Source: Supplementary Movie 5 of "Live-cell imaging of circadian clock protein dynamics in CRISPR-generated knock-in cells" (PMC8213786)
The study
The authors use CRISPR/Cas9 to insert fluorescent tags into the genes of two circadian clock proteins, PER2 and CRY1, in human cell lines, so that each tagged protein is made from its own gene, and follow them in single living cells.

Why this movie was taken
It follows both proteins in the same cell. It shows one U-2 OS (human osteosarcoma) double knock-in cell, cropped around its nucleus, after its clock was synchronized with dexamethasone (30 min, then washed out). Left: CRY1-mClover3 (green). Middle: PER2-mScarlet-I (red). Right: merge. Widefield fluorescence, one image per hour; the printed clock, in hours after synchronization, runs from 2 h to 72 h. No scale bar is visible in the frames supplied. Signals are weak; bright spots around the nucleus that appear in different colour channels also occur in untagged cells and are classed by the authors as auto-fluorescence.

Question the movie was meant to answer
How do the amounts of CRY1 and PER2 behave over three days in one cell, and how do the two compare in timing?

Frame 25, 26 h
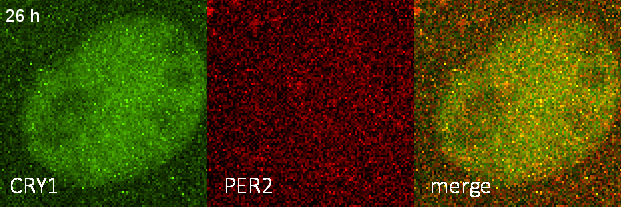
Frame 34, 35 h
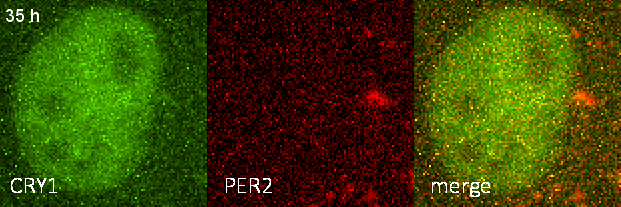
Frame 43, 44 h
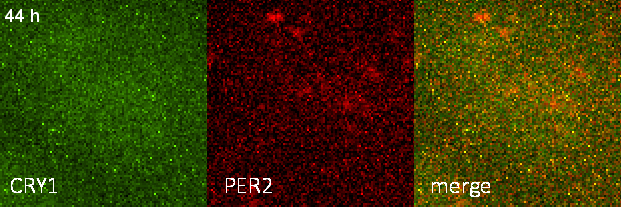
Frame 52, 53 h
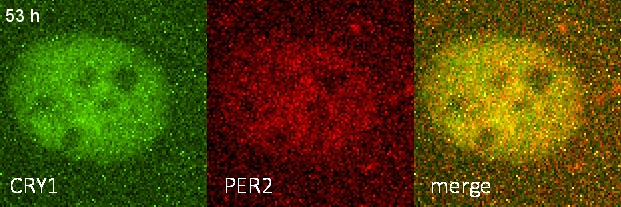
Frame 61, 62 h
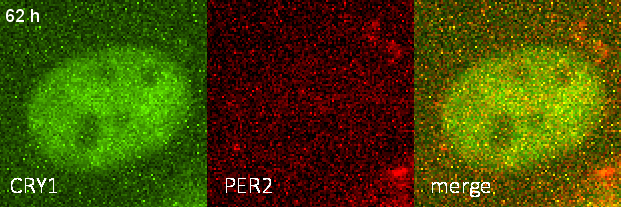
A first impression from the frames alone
PER2 nearly skips the middle cycle while CRY1 still makes a wave. Seen: nuclear PER2 is strong at about 10-12 h and 53-54 h, with only a faint haze at 26-29 h between them. CRY1 makes a modest wave at 35-36 h with no detectable nuclear PER2. Known: PER2 supports CRY stability and repressor assembly, so the two are usually expected to oscillate together. Inference: the cell may be alternating strong and weak PER2 cycles about 42 h apart (period-doubling-like behaviour). Alternatively, the middle pulse was cut by a preceding division, or PER1 substituted for PER2. The weak PER2 signal and its high, falling background could hide a moderate pulse.

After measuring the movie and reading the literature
One cell nearly skips a PER2 cycle
In this one cell the clock protein PER2 rises strongly on days one and three but barely on day two, while CRY1 still makes a small day-two rise; the paper plots this, a reviewer asked about it, and the authors' comparison of 91 cells shows no consistent low second day.

The cause of the weak cycle cannot be tested on this movie: it is one cell with three cycles, the first of them started by dexamethasone, and the test that could be made in other cells, the authors' own, speaks against a general pattern.

The observation itself holds. In this one U-2 OS nucleus PER2 reaches about 81 units at 11 h, 11 at 27 h and 53 at 53 h above the surrounding ring. The early panel is saturated, which only understates the first pulse. Comparing nucleoplasm with nucleoli, which needs no outside background, gives 50, 15 and 43 over a baseline of about 8. A middle pulse as large as the third was not hidden. The 26-29 h haze is the highest window between 21 and 43 h in three measures, but its nucleolus contrast is only slightly above later hours, and division frames at 43-44 h give equal values. CRY1 makes a shallow wave at 35 h, when PER2 is at background.

A regular alternation is not supported. Neither of the 2 other PER2 movies nearly skips its middle cycle and then returns: one has a clear middle pulse, smaller than its third, and one has a modest second pulse and no clear third. The authors compared day-2 and day-3 PER2 peaks in 91 cells and found no significant difference, p = 0.07, with day 3 the lower. Large swings go both ways, about 6 cells up and 5 down by eye. Those 6 also mean that this cell may have company, as noise would give.

My best reading is single-cell amplitude noise. PER2::LUC fibroblasts vary by 37% in amplitude. Against it, the fall here is larger than that figure suggests, and the haze comes only 16 h after the first peak. A disturbance by the division near 19-20 h is the main rival, since divisions shift circadian timing in NIH3T3 cells. Yet the division at 44 h in the same cell was followed by a strong pulse. That CRY1 rises without visible PER2 is less puzzling because the paper finds CRY1 about 8-fold more abundant at its peak, and later; that link is inference.

None of this is new. Fig. 3c plots these traces with both divisions marked, and a reviewer asked why the second PER2 peak is low and the third higher; the authors replied that single cells vary. Supplementary Fig. 5 covers two days only and cannot add to it. I score the finding as real, already plotted and already answered.

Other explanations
1. Division near 19-20 h cut or advanced the middle pulse (about 22%). For: the haze follows it; divisions change circadian timing in NIH3T3 cells. Against: 1 of 2 divisions in this cell, at 44 h, was followed by a strong pulse; the Movie 4 cell divided near its first peak and kept a middle pulse. Needed test: cells sorted by division time; cannot be run here.
2. Dexamethasone-driven first pulse that left a weak second one (about 7%). For: the first 24 h are marked as a possible acute response. Against: PER2-Luc populations and most single-cell means have a clear second peak.
3. Period doubling (about 2%). Needed test: alternation over at least four or five cycles and in other cells. The first cannot be run on three cycles; the second came out against it as a general rule (91 cells), although it does not exclude a rare cell.
4. Background, bleaching, focus or display clipping hid a normal middle pulse (about 4%). Against: nucleolus contrast agrees, nucleoli are sharp in CRY1 at 26-36 h, and the authors' raw-data trace agrees. For: the PER2 panel is dim and clipped near zero in these hours.
5. PER1 replaces PER2: not testable; PER1 was not tagged.

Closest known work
PMC8213786 (source, opened): same cell, same trace, the same question by a reviewer and a 91-cell test. What is left as new: only the label of period doubling, which is unsupported.
PMC3315561 (opened in passages): six-week single-fibroblast PER2::LUC; same, large amplitude variation (CV 37%) and rare arrhythmic stretches; differs in being mouse, luciferase, without CRY1.
PMC4299496 (Bieler 2014, opened in passages; cited in the authors' reply): division and noise alter single-cell circadian intervals in NIH3T3; differs in reporter (Rev-Erba-YFP), and no skipped PER2 cycle in the passages read.
PMC4654518 and PMC12218236 were found and not opened.

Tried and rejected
Raw nuclear PER2 without background: follows the falling red background, rejected. Ring subtraction at 2-4 h and 19 h: auto-fluorescence and the dividing cell dominate, not used. Haze as pure background: rejected because all three measures peak in the same window, though the nucleolus contrast is a weak witness. Counting cells in Fig. 3d: rows are normalized and the picture too small, so Fig. R1 was used. Two searches for period doubling or 48 h alternation found no matching paper, which is not proof of absence.

